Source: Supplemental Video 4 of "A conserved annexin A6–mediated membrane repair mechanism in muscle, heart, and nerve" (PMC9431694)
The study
The authors use a laser to wound the plasma membrane of living cells isolated from mice and film annexin A6, a protein that binds membrane lipids when calcium is present. The mice (Anxa6gfp) carry a GFP tag on annexin A6 at its own gene locus, so it is not overexpressed.

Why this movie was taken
It compares annexin A6 made by the cell with annexin A6 added from outside. A single isolated skeletal muscle fiber from an Anxa6gfp mouse (not dystrophic) is filmed in the presence of purified recombinant annexin A6 fused to tdTomato. Green: the fiber's own annexin A6-GFP. Red: the added recombinant annexin A6-tdTomato. It is one merged two-colour panel. The methods describe a multiphoton laser spot of about 0.4 µm applied for 1 s to the lateral edge of the fiber, with one image taken before damage. Exact frame times, protein concentration, whether the mouse was heterozygous or homozygous, and the movie's scale are not given.

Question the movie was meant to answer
How are the cell's own and the added annexin A6 distributed before and after a laser wound, and how do the two signals compare over time?

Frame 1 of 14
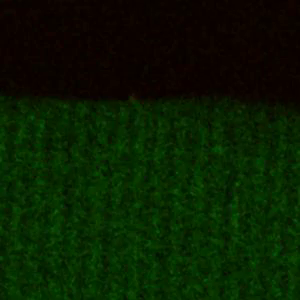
The system is one isolated, non-dystrophic muscle fiber, a long multinucleate cell whose sarcolemma separates low-calcium sarcoplasm from a bath that normally contains about ten thousand times more free calcium. The fiber makes its own annexin A6-GFP from the native locus, while recombinant annexin A6-tdTomato waits outside. In other work, annexin A6 stays largely soluble at resting calcium; when the membrane tears, inflowing calcium lets it bind exposed acidic phospholipids such as phosphatidylserine and build a repair cap. The laser wound will test whether the internal and external pools reach the same site, and how each builds up.

The fiber now looks intact and resting. Annexin A6-GFP is spread through the sarcoplasm, with no rim along the sarcolemma and no cap. Faint bands running across the fiber suggest that the protein sits in, or is excluded from, parts of the sarcomere lattice. The recombinant protein is barely detectable in the bath and does not coat the membrane, as expected if an intact sarcolemma keeps its phosphatidylserine on the inner leaflet. One faint speck carrying some tdTomato signal sits at the fiber edge. It could be a little protein bound to a pre-existing blemish or debris, or the earliest trace of injury; this frame alone cannot decide.

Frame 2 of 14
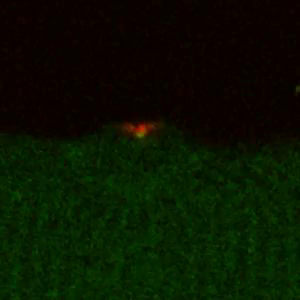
The sarcolemma has evidently been wounded, and annexin A6 from both sides is already gathering there. Recombinant annexin A6-tdTomato, barely detectable in the bath before, now forms a compact patch on the outer face of the lesion, with short wings along the edge. It probably binds phosphatidylserine exposed on torn membrane, and needs only bath calcium to do so. The fiber's own annexin A6-GFP is concentrated mainly in a small spot at the patch's inner side, where the two signals overlap. This fits internal protein meeting inflowing calcium, although laser-induced autofluorescence could contribute to so bright a spot. The brighter tdTomato does not prove that more molecules of the added protein are bound.

The fiber surface now bulges around the wound while the flanking edge has shifted inward, and the cross-bands are less distinct beneath it. Calcium entry probably triggered local contraction; swelling or a change of focus could contribute. The earlier speck lay near this site, but its origin remains unresolved.

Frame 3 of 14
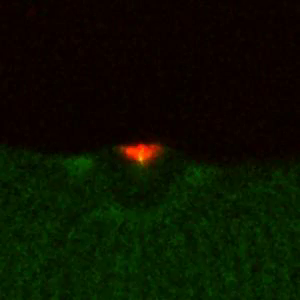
Both pools of annexin A6 keep building the cap, and the sarcoplasm beneath is now reorganizing. Annexin A6-tdTomato has thickened from a winged patch into a bright wedge, so the bath, a large reservoir, is still supplying protein to exposed lipid. Annexin A6-GFP now shows as a narrow streak through the cap's centre and inner tip, where the signals overlap.

Below the cap, a rounded zone has lost much of its annexin A6-GFP, while clusters about twice as bright as resting sarcoplasm flank it and a fainter band borders its deep side. The fiber's own protein has probably been drawn partly into the cap and partly onto membranes at the margin, where calcium is high enough for binding. Freely diffusing protein should refill the gap, so the fairly distinct boundary hints at binding or displacement. Bleaching by the laser fits less well, because the previous frame showed at most a slight dimming here and the margin is enriched.

The sarcomeres are being pulled toward the wound: cross-bands that ran straight across the resting fiber now lean inward from both sides, by roughly 10 to 17 degrees, and converge on the lesion. Calcium-driven shortening of the myofibrils near the tear is the likely cause, and it may help to empty the zone. The whole fiber edge has also moved further inward, consistent with contraction or drift.

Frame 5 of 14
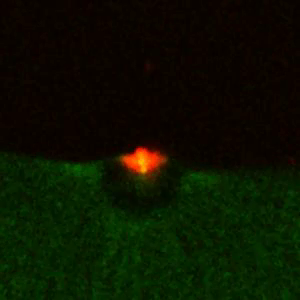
The fiber's own annexin A6 is now catching up in the cap: the GFP streak, earlier confined to the centre and inner tip, has brightened and widened until it runs through most of the cap's depth. Annexin A6-tdTomato still dominates the flanks as the cap rounds outward into a central peak. This layout suggests that internal protein arrives through a narrow core at the lesion, while bath protein coats lipid around it, probably including membrane pushed outward.

The depleted zone beneath has become darker and more sharply bounded, which strengthens the case for sustained binding or physical exclusion over passive mixing. In other work on wounded muscle fibers, a similar annexin A6-poor zone lies under the cap. The flanking GFP clusters now lie flatter against the fiber edge, perhaps on nearby membrane.

A faint haze reaches below the cap, either protein on inner membranes or out-of-focus glow. The tdTomato protein has not visibly flooded the sarcoplasm, so capture at the wound limits its spread, though this does not prove resealing.

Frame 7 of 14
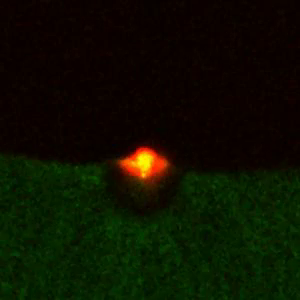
Both pools of annexin A6 now surge into the cap, the fiber's own protein proportionally more. The GFP streak has swollen into a bright bulb on a narrow inner stalk, most sharply late in this interval, and a branch reaches into one flank. Annexin A6-tdTomato still forms the outer rim and flanks, and after slowing it jumps in the same late step, so the cap's bright area ends nearly half as large again. The shared jump could mean faster delivery or more exposed lipid, but a longer gap between frames would look the same. The nested layout probably reflects internal protein feeding outward through the lesion and binding membrane within a shell that bath protein had already built.

As the bulb grows, the flanking GFP clusters fade. In injured human myotubes, annexin A6 moves along the sarcolemma to the wound in a wave and ends up in an external cap (PMC8877144), so these clusters may be protein on its way in. Release as local calcium fell would also fit. The GFP-poor zone gets darker without much change in size, so loss still outpaces refilling. The tdTomato haze there strengthens while GFP falls and the GFP bulb brightens. Glow from the cap should raise both signals, so some tdTomato probably lies inside the fiber or on membrane just out of focus.

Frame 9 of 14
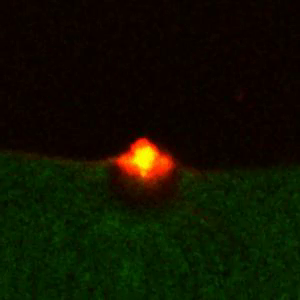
The added annexin A6 is now spreading beyond the cap, along the neighbouring sarcolemma and along a second path over or into the fiber. A thin tdTomato rim extends from both flanks and reaches farther on one side. Phosphatidylserine has probably become exposed on the outer leaflet away from the tear, perhaps through calcium-activated scrambling or lateral lipid flow. Bound protein sliding out of the cap is another possibility, and a focus change could make the rim easier to see. A very faint, patchy oblique tdTomato line also starts to show at the margin of the GFP-poor zone, without matching GFP. It could be a surface crease or membrane deeper in the fiber.

The cap itself grows in both pools. The tdTomato shell is taller and wider, with rounded shoulders, and the GFP bulb enlarges by about half, in proportion to the shell. Internal protein is therefore still arriving, yet it forms no rim of its own, which keeps this pool focused at the lesion.

The GFP-poor zone is slightly shallower and its deep border softer, hinting at slow refilling or fiber movement. The tdTomato haze within it keeps strengthening while no comparable glow extends into the bath above the cap. That favours tdTomato within the fiber or on membrane just out of focus over simple glow, though it does not show whether the wound is open.

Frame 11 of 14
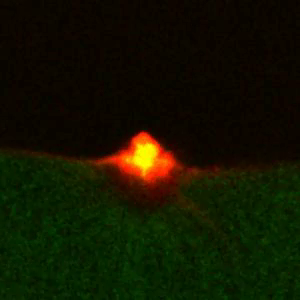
The added annexin A6 now binds more strongly along both paths beyond the cap. Along the sarcolemma, the tdTomato rim has brightened and its root on one flank has thickened into a tapering tail, while patches dot the other. Its stepwise strengthening makes a focus change alone less likely and favors continued lipid exposure or spread from the cap. The oblique tdTomato line has become continuous and longer. It is brightest near the wound and points straight back to the lesion, so protein or lipid exposure probably spreads outward from there. It may be a surface crease created by contraction, an attached strand, or internal membrane reached by protein that entered; T-tubules, which normally run across the fiber, fit the oblique course less well.

The cap keeps growing in both pools. The GFP bulb enlarges by about a third, as does the tdTomato shell, and it extends outward as the cap rises. The fiber is therefore still delivering its own protein, although clipped signal in both channels hides how much is added at the centre.

The GFP-poor zone shrinks from its edges, supporting slow refilling or recoil of displaced sarcoplasm, but its core stays as dark as before. The tdTomato haze there is stronger while no equal glow reaches into the bath, which favours entry or out-of-focus membrane over glow and does not establish an open wound.

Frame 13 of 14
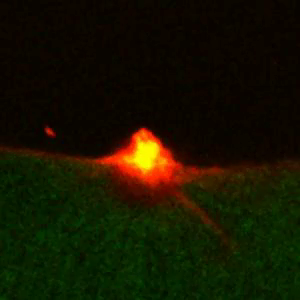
Both pools of annexin A6 keep adding to the cap, while only the added protein keeps finding new surface beyond it. The GFP bulb has grown by more than a quarter in this interval, close to the tdTomato shell's gain of about a third, so delivery of internal protein continues. Most of the bulb's growth is outward, into the rising cap. This fits human myotubes, where annexin A6 collects in a dense membrane structure on the outside of the cell (PMC7409186).

The oblique tdTomato line brightens strongly and lengthens a little, still fading with distance from the wound, so bound protein or lipid exposure is probably advancing along a continuous structure. Without a matching GFP streak, a surface fold or attached strand open to the bath seems likelier than internal membrane, though entry through the lesion remains possible. Along the sarcolemma, the tdTomato patches on one flank merge into a thicker strip and the opposite tail broadens, consistent with continuing phosphatidylserine exposure.

The GFP-poor zone is smaller as the cap's base and surrounding sarcoplasm encroach on it. A tdTomato-bearing particle lies in the bath. Similar ones crossed the bath earlier and this one was not seen leaving the cap, so it is probably drifting debris.

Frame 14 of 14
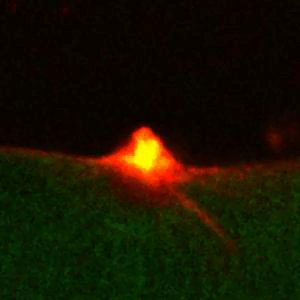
The repair cap is still gaining annexin A6 from both pools when the movie ends, with no clear steady state. The GFP bulb stays in place inside the tdTomato shell and enlarges by a few percent, while the shell gains about a tenth, mostly at its base, which fuses more fully with the neighbouring rim. The bath is probably still supplying protein to lipid around the wound, and clipped signal hides change in the core. No GFP rim has formed, so the two pools remain nested and differ most along the surrounding sarcolemma.

The oblique tdTomato line is clearly stronger but its far end has barely advanced, suggesting that protein is filling in a structure of limited length. Its identity remains open. The GFP-poor zone has shrunk again and its core begins to brighten, so the sarcoplasm has partly recovered. It remains hazed by tdTomato, and resealing remains untested.

The earlier bath particle is gone and other faint ones have appeared elsewhere, which favours drifting material over a fragment shed from this cap.

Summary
The fiber keeps annexin A6-GFP in low-calcium sarcoplasm, while the bath supplies annexin A6-tdTomato. In other work, calcium entering a tear lets annexin A6 bind exposed acidic phospholipids and form a repair cap outside the cell (PMC7409186). Exact times are unknown, so I give frames.

In frame 1, annexin A6-GFP is diffuse with straight cross-bands, and tdTomato is barely detectable apart from one edge speck. By frame 2, both pools mark the wound. By frame 3, a tdTomato wedge surrounds a narrow GFP streak above a GFP-poor zone with brighter flanking clusters, and the cross-bands lean toward the lesion. GFP swells into a central bulb by frame 7 as the clusters fade, and tdTomato jumps in the same step. From frames 8 to 9, tdTomato lines the neighbouring sarcolemma and a faint oblique line appears. In frames 9 to 14, the bulb and shell both keep growing while rim and line strengthen. The GFP-poor zone darkens to about frame 7, then shrinks but persists. Calcium, phosphatidylserine and resealing were not measured.

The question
This movie answers the question clearly for distribution and partly for timing. Before wounding (frame 1), the fiber's own annexin A6 is diffuse inside and the added protein does not coat the sarcolemma. After wounding (frame 2 onward), both concentrate at the same lesion but nest rather than coincide: GFP fills a core, overlapping tdTomato, within a tdTomato-dominated shell (frames 3, 7, 14). Added protein looks broad first and GFP lags; GFP catches up by about frame 7. From then on both expand in near proportion, each bright area roughly doubling between frames 9 and 14, without a clear plateau. Only tdTomato spreads beyond the cap. Relative amounts and true kinetics remain unresolved, because this is one fiber, without frame times or calibrated brightness, and tdTomato clips from frame 3 and GFP from frame 7.

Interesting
1. Sarcoplasm beneath the cap loses GFP while flanking clusters brighten, then fade (frames 3 to 7); the zone partly refills later. Transient calcium-driven binding may capture the protein and pass it to the cap, as in the wave of annexin A6 along injured myotubes (PMC8877144). Contraction may also displace sarcoplasm, since cross-bands converge on the wound. The pattern is clear, the cause moderately uncertain. Image a calcium sensor and an inert cytosolic protein, with contraction blocked.

2. Added annexin A6 spreads along neighbouring sarcolemma without a comparable GFP rim (frames 8 to 14). Phosphatidylserine may become exposed beyond the tear, or bound protein may move from the cap. I am confident of the spread, not its source. Add a phosphatidylserine probe, inhibit scrambling, and photobleach the rim or cap.

3. TdTomato also appears over or within the fiber: a haze fills the GFP-poor zone without equal glow in the bath, and an oblique line pointing back to the lesion brightens and lengthens (frames 8 to 14). The haze could be protein that entered or out-of-focus coated membrane; the line could be a surface fold, an attached strand or internal membrane. Z-stacks with a membrane-impermeant dye, added before or after wounding, could separate these.

